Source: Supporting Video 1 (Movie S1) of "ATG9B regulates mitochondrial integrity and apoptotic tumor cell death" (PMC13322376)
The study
The authors express tagged forms of ATG9B, a transmembrane lipid scramblase linked to autophagy, in human lung and liver cancer cell lines, and ask where it is found in the cell and what its expression does to the cells and their organelles.

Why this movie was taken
It is the control for the movies of cells expressing GFP-ATG9B. H1299 human lung carcinoma cells were transfected with the empty GFP vector (green, GFP alone, not fused to ATG9B) together with Hsp60-mCherry (red, marks mitochondria). Single panel, live Airyscan confocal microscopy, 63X oil objective, 37°C and 5% CO2. Imaging started 9 h after transfection, one frame about every 10 min; the printed clock counts from the start of imaging and runs from 0 to 2704 min (about 45 h). Scale bar 10 µm.

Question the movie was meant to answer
In cells expressing GFP alone, how do the mitochondria and the cells look and behave over the recording, and does either change?

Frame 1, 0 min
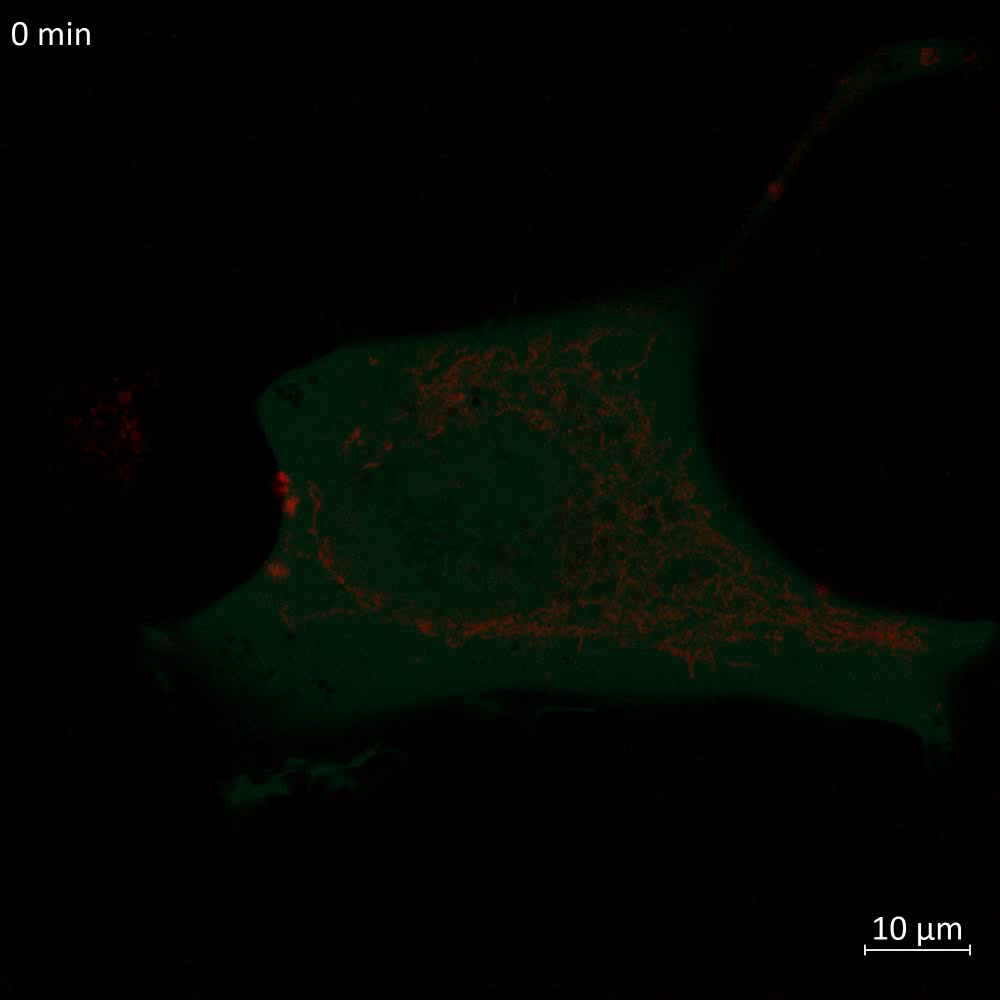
This H1299 carcinoma cell is spread and adherent, and about 9 h after transfection it shows no obvious sign of stress. GFP alone has no targeting signal and is small enough to pass nuclear pores, so it fills cytosol and nucleus alike. Its even, still dim signal serves as a volume marker, broken only by small GFP-excluding spots that are probably vesicles. Hsp60 is a matrix chaperonin, normally imported by energized mitochondria, so Hsp60-mCherry outlines the mitochondrial matrix.

The mitochondria form thin, branched threads around the nucleus and into the tapering arm, a pattern that elsewhere reflects balanced fusion and fission and transport along microtubules. They leave much of the peripheral cytoplasm sparsely occupied. A few bright clumps at the concave edge could be compact mitochondria or aggregated reporter.

The cell's concave margins run between extended corners, as expected when actomyosin tension pulls against adhesions. The detached-looking, GFP-filled ruffle beyond the lower margin is probably a thin lamella that meets the focal plane only in part. A slender process reaches away at the opposite side, and a neighbour carries Hsp60-mCherry with no detectable GFP.

The control asks whether GFP expression, transfection and about 45 h of illumination by themselves alter this network or the cell's survival, shape and movement.

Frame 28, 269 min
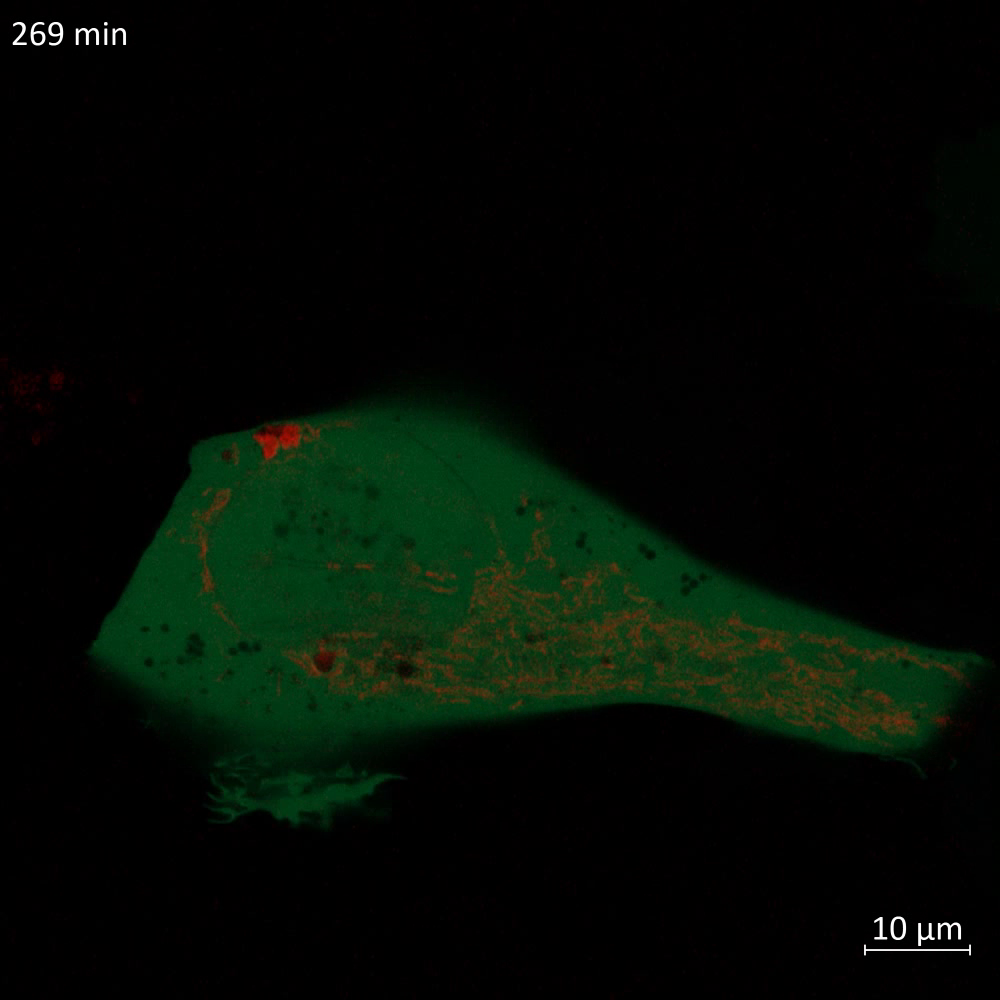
The cell is changing from a multi-cornered spread shape to an elongated one. The concave margin near the nucleus fills out by about 140 min, while the slender process thins to a thread that ends in a vesicle-filled, Hsp60-mCherry-positive tip. Between 220 and 239 min the thread breaks: the tip stays out and moves away beyond the field, and by 249 min the corner it leaves collapses. Cortical tension probably snapped the thinned strand while its far end held to something motile, so the cell lost a small piece of cytoplasm. The lower ruffle repeatedly fades and re-forms, supporting a motile lamella.

GFP brightens throughout cytosol and nucleus as expression accumulates, without visible aggregation. Mitochondria stay threadlike but largely leave the far side of the nucleus and align along the remaining arm, probably following microtubules as the cytoplasm reshapes. There is no wholesale fragmentation.

The Hsp60-mCherry clumps gather into one compact cluster, distinct from the network. More GFP-excluding spots appear, perhaps endolysosomes or lipid droplets. Of two larger perinuclear ones, one contains Hsp60-mCherry signal, possibly a lysosome holding mitochondrial material, though this cannot establish mitophagy. The cell remains intact.

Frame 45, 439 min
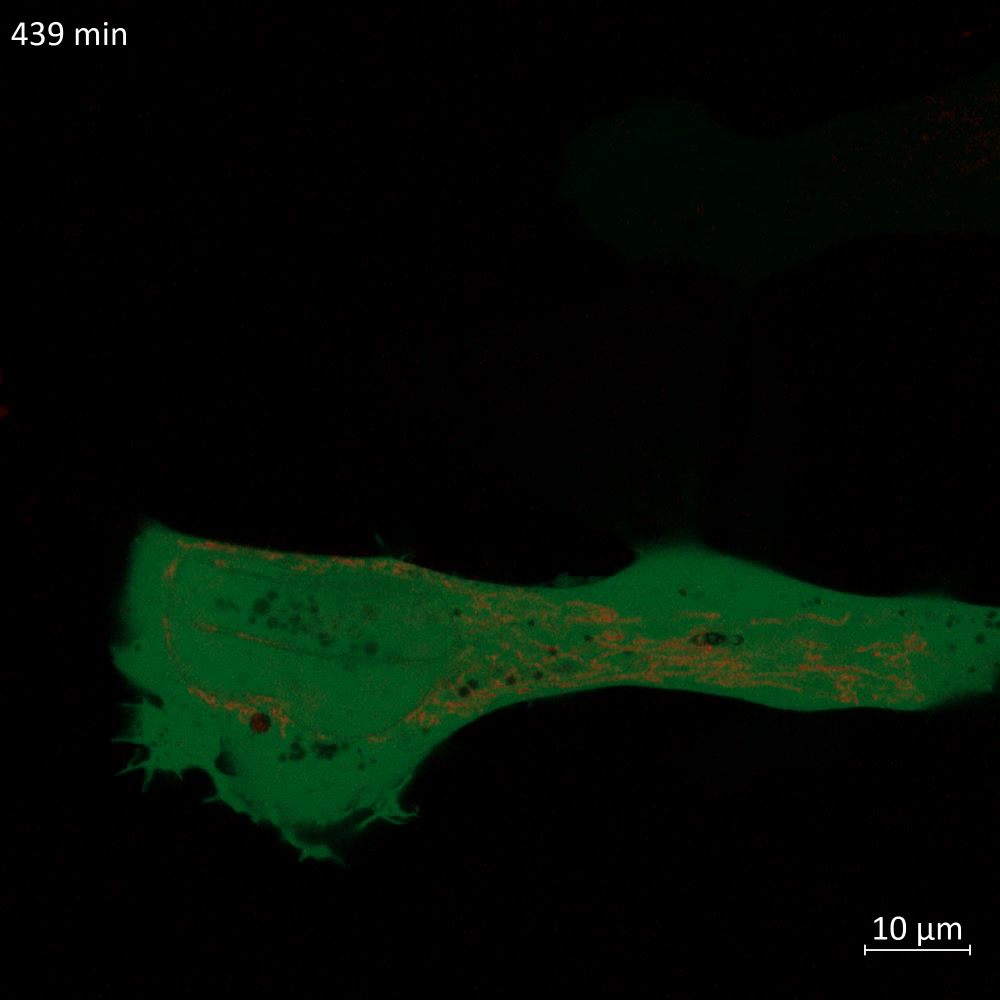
The cell now turns elongation into active motility. Until about 329 min the lower lamella broadens while the opposite arm draws in slightly. By 359–379 min the upper margin has pulled inward, leaving fine strands that look like retraction fibres still attached to the substrate. The arm then re-extends beyond the field by 409 min, just as the lamella has been withdrawn. The lamella pushes out again by 419 min and carries spiky, filopodium-like projections by 439 min. Actin-driven protrusion and actomyosin contraction probably alternate at different margins.

The nucleus narrows with the body, and threadlike mitochondria follow its rim, a nuclear groove and the arm, so this large reshaping occurs without fragmenting the network. GFP keeps accumulating, still diffuse.

The bright Hsp60-mCherry cluster shrinks at the retracting margin and is gone by 439 min. It may have been shed or left the focal plane, making a surface-bound aggregate more plausible than mitochondria. The vacuole containing Hsp60-mCherry persists beside the nucleus, whereas its empty partner is no longer visible.

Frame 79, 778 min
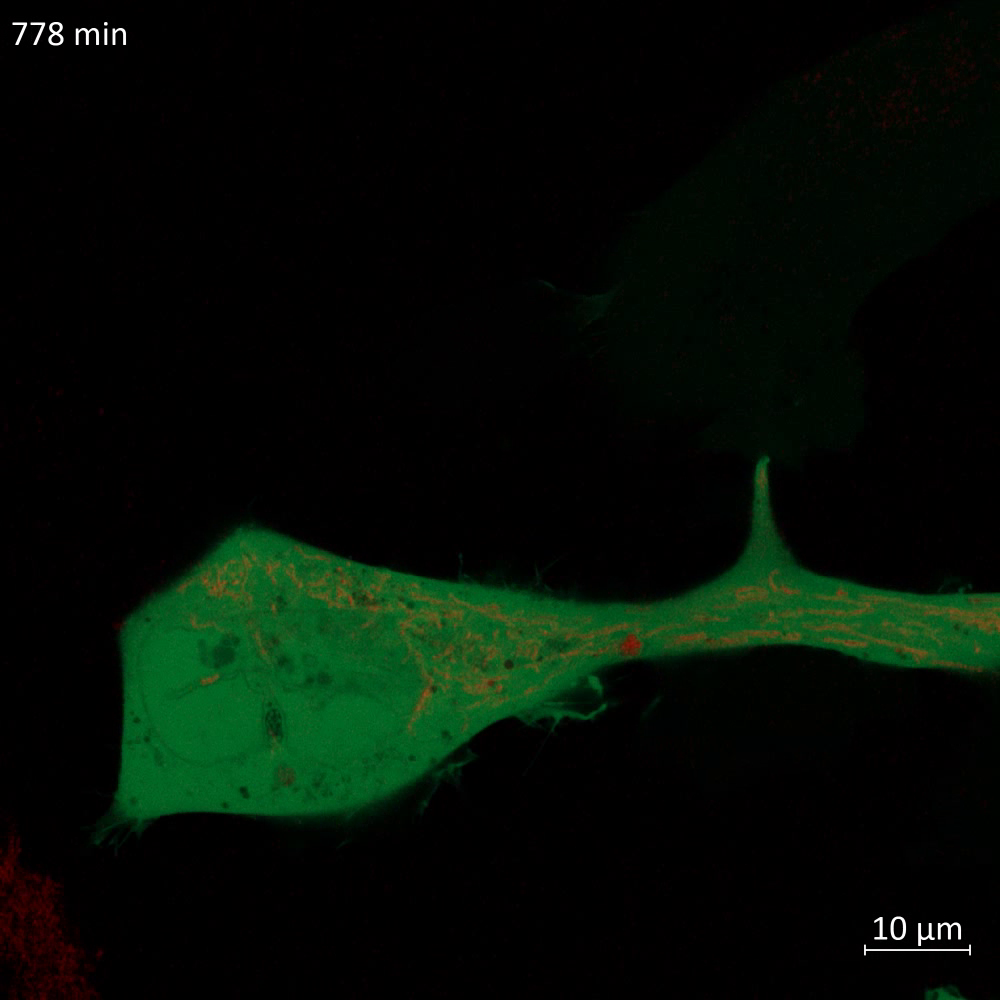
The cell settles into a polarized, tethered shape. At 449 min the bulge on its arm already holds a thin strand to the weakly GFP-positive neighbour. That strand tears away by 469 min, leaving GFP-positive fibres beside the neighbour's margin. By 499 min the bulge has grown into a tapered side process that reaches the neighbour again. The process stays taut when the neighbour draws back at 549–609 min, so it is probably anchored to the substrate, although an out-of-focus contact is possible. At 778 min its tip ends at the neighbour's returned margin, about 9 µm out. Mitochondria enter its base from about 609 min and lie along it later, probably carried on microtubules.

The spiky lamella is withdrawn by about 469 min. The nuclear end rounds, then becomes angular by 778 min, with fibres at one corner suggesting retraction under tension. The arm narrows while its threadlike mitochondria stay aligned. Others, with vesicles, occupy a deepening nuclear fold.

The Hsp60-mCherry-containing vacuole fades after 569 min, through processing or focus. A compact Hsp60-mCherry clump shows in the arm at 469–489 and 569–589 min and at the neck from 639 min, perhaps aggregated reporter or condensed mitochondria. GFP stays diffuse, and the network is not broadly fragmented.

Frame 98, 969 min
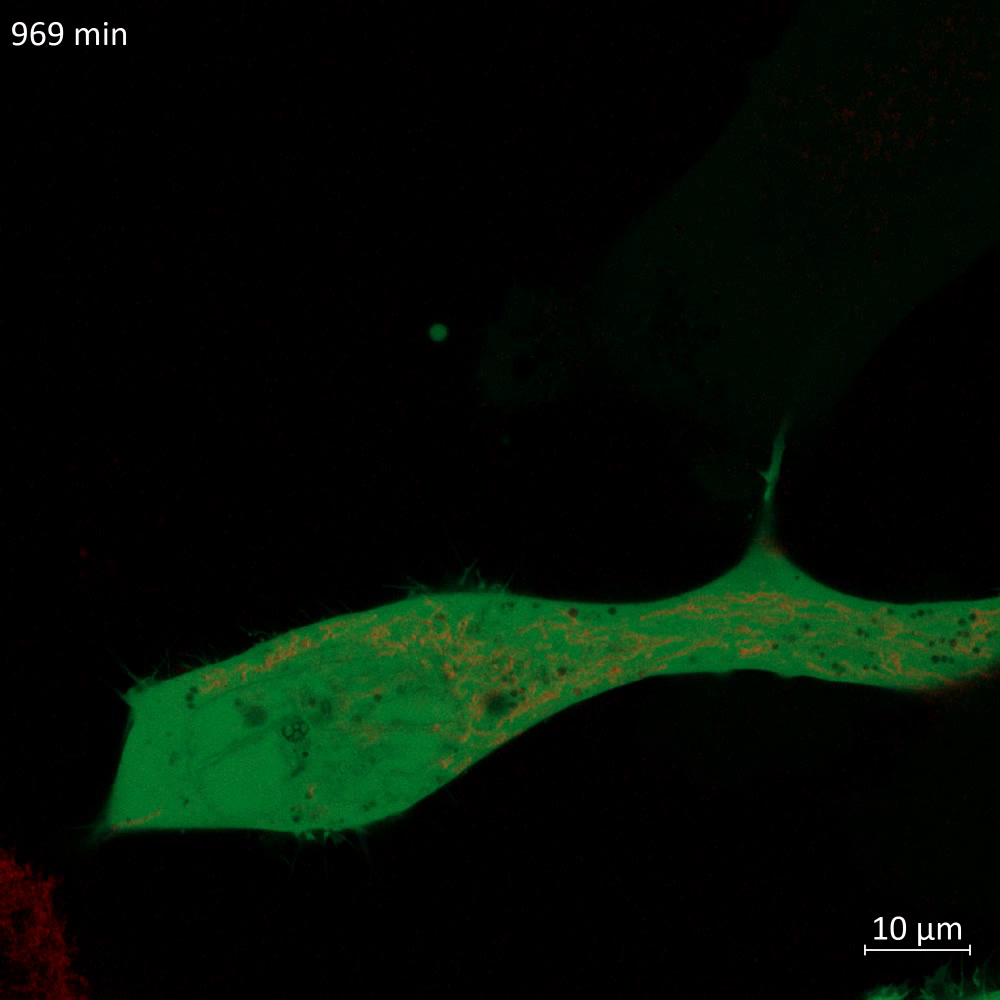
The cell abruptly trades its broad, angular nuclear end for a slimmer, spindle-like shape. Through about 939 min the upper corner holds with only modest shifts, then between 939 and 969 min it collapses toward the nucleus, leaving short fibres along the margin. Adhesions there probably gave way under actomyosin tension. The narrow neck widens over the same 30 min, so the released body probably pushes or flows cytoplasm toward the arm.

Threadlike mitochondria spread through the widened neck, and a few reach the far corner; the network still shows no broad fragmentation. The side process is a longer, thin strand again by 798 min and keeps its tip at the neighbour's shifting margin, with mitochondria confined mostly to its base.

The neck's compact Hsp60-mCherry clump is last distinct at 838 min, then cleared or out of focus. GFP-excluding vesicles become more conspicuous in the arm, perhaps endolysosomes or lipid droplets. A compartmented vacuole intermittently visible at the nuclear fold could be endolysosomal. GFP remains diffuse and the cell intact.

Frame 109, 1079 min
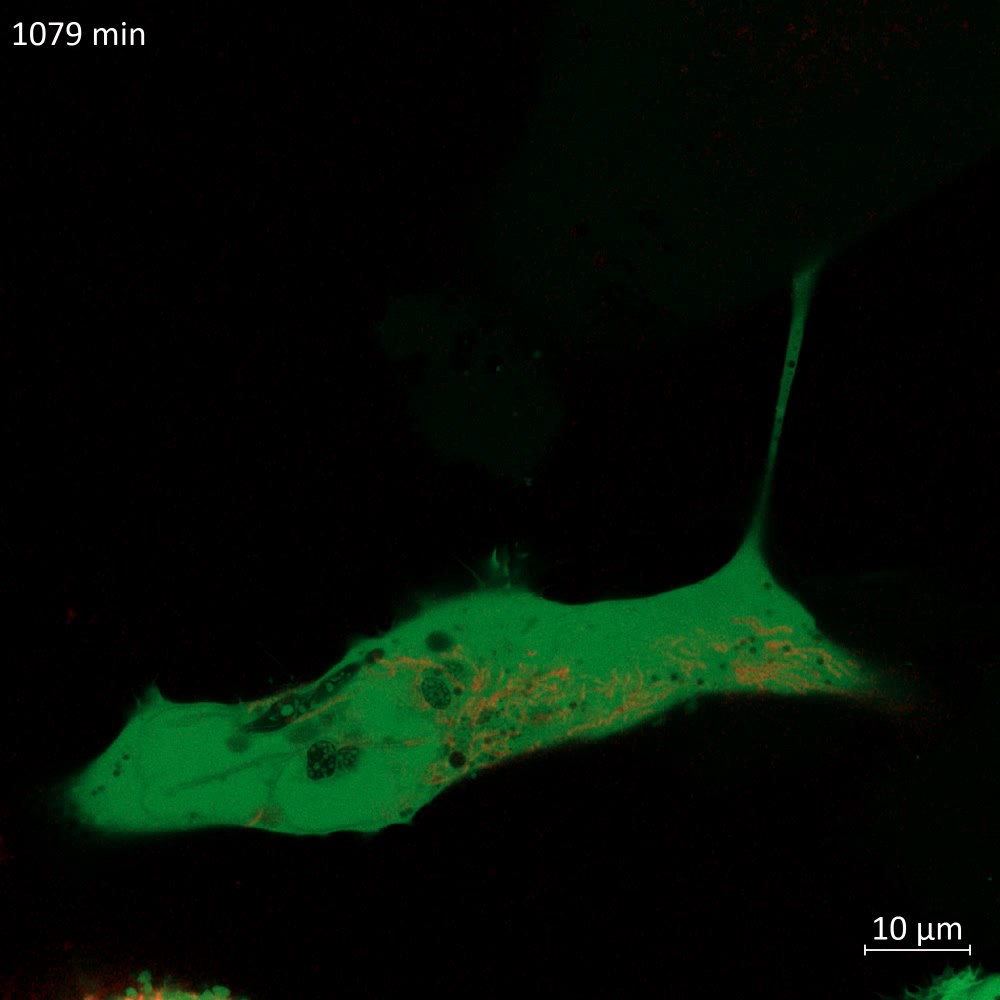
The cell draws in its long arm while the side process becomes a taut tether. The arm's far end enters view by 1039 min and shortens to a wedge by 1079 min, probably because its adhesions released under actomyosin tension. Threadlike mitochondria bunch in parallel at the retracting tip and vacate the upper neck, still without broad fragmentation.

The side process roughly doubles in length, mostly between 1019 and 1039 min, as the weakly GFP-positive neighbour's margin recedes. Its tip stays at that margin, which makes attachment to the neighbour more likely than the substrate anchoring I favoured earlier.

Large GFP-excluding vacuoles accumulate around the nuclear folds from 989 min. By 1079 min several are micrometres wide with speckled, partly GFP-positive contents. They are probably swollen endolysosomes or autolysosomes, perhaps fed by macropinocytosis, so this GFP-only cell is vacuolating. Stress from expression or imaging is possible, but the cell remains intact.

At the lower border, a strongly labelled cell with bleb-like projections appears by 1059 min, too incompletely seen to judge its state.

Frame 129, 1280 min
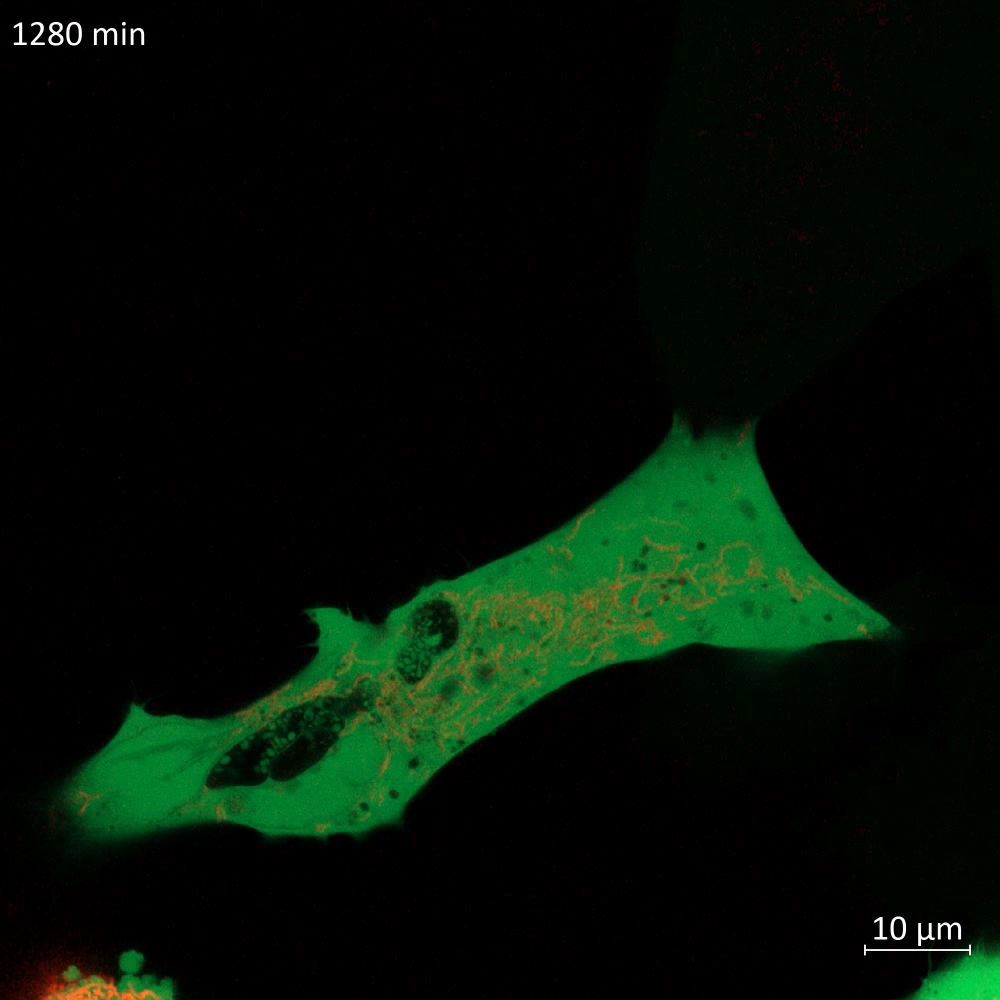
The cell loses its tether, then re-engages the same neighbour with a broad protrusion. The strand thins and becomes beaded by 1149 min and is almost gone by 1179 min, probably broken or drained of cytoplasm. Meanwhile the retracted arm rounds into a blunt lobe, so its wedge shape was temporary. As the weakly GFP-positive neighbour advances, a new corner rises by 1250 min and by 1280 min meets its margin with two prongs. The concave edges between prongs and arm tip suggest tension on a new contact.

Threadlike mitochondria spread through the widened arm, again without broad fragmentation.

The perinuclear vacuoles, rather than resolving, enlarge from about 1179 min, the longest compartment now approaching 20 µm, probably by fusion and fluid uptake. A thin GFP-positive partition crosses it from 1179 min, so it is probably several abutting compartments. The GFP-positive globules inside may be engulfed cytoplasm or cytoplasmic folds. Vacuolation is therefore progressive in this GFP-only cell, yet it still protrudes and stays intact.

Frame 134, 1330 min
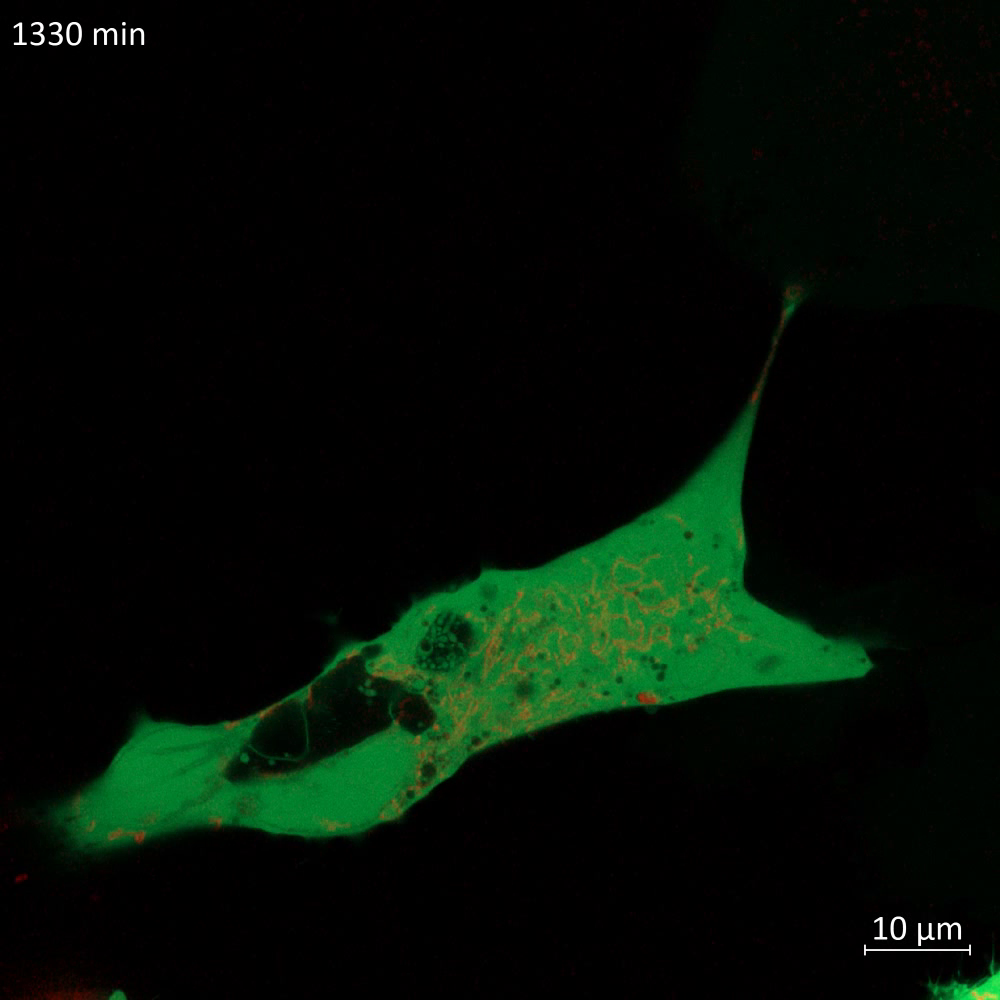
The cell stays attached to the weakly GFP-positive neighbour, which pulls back and draws the new contact into a second tether. The two prongs become a single peak by 1300 min, which tapers and is a thread by 1330 min. Its tip tracks the neighbour's receding margin, strengthening the case for cell-cell adhesion. Hsp60-mCherry signal along the thread suggests that a mitochondrion entered it. In the body, mitochondria become wavier and less aligned but remain threadlike.

The elongated perinuclear vacuole loses most of its globules and by 1330 min is wider and clearer. The thin GFP-positive partitions crossing it, sharp from 1290 min, are probably cytoplasm squeezed between abutting vacuoles. Fewer partitions remain by 1330 min, suggesting swelling and partial fusion. An adjoining compartment holds Hsp60-mCherry signal, perhaps mitochondrial material, though mitophagy remains unproven.

Bright Hsp60-mCherry clumps appear at both margins by 1290 min; only the lower one persists. They may be adherent debris, perhaps from the blebbing cell, now nearly out of view.

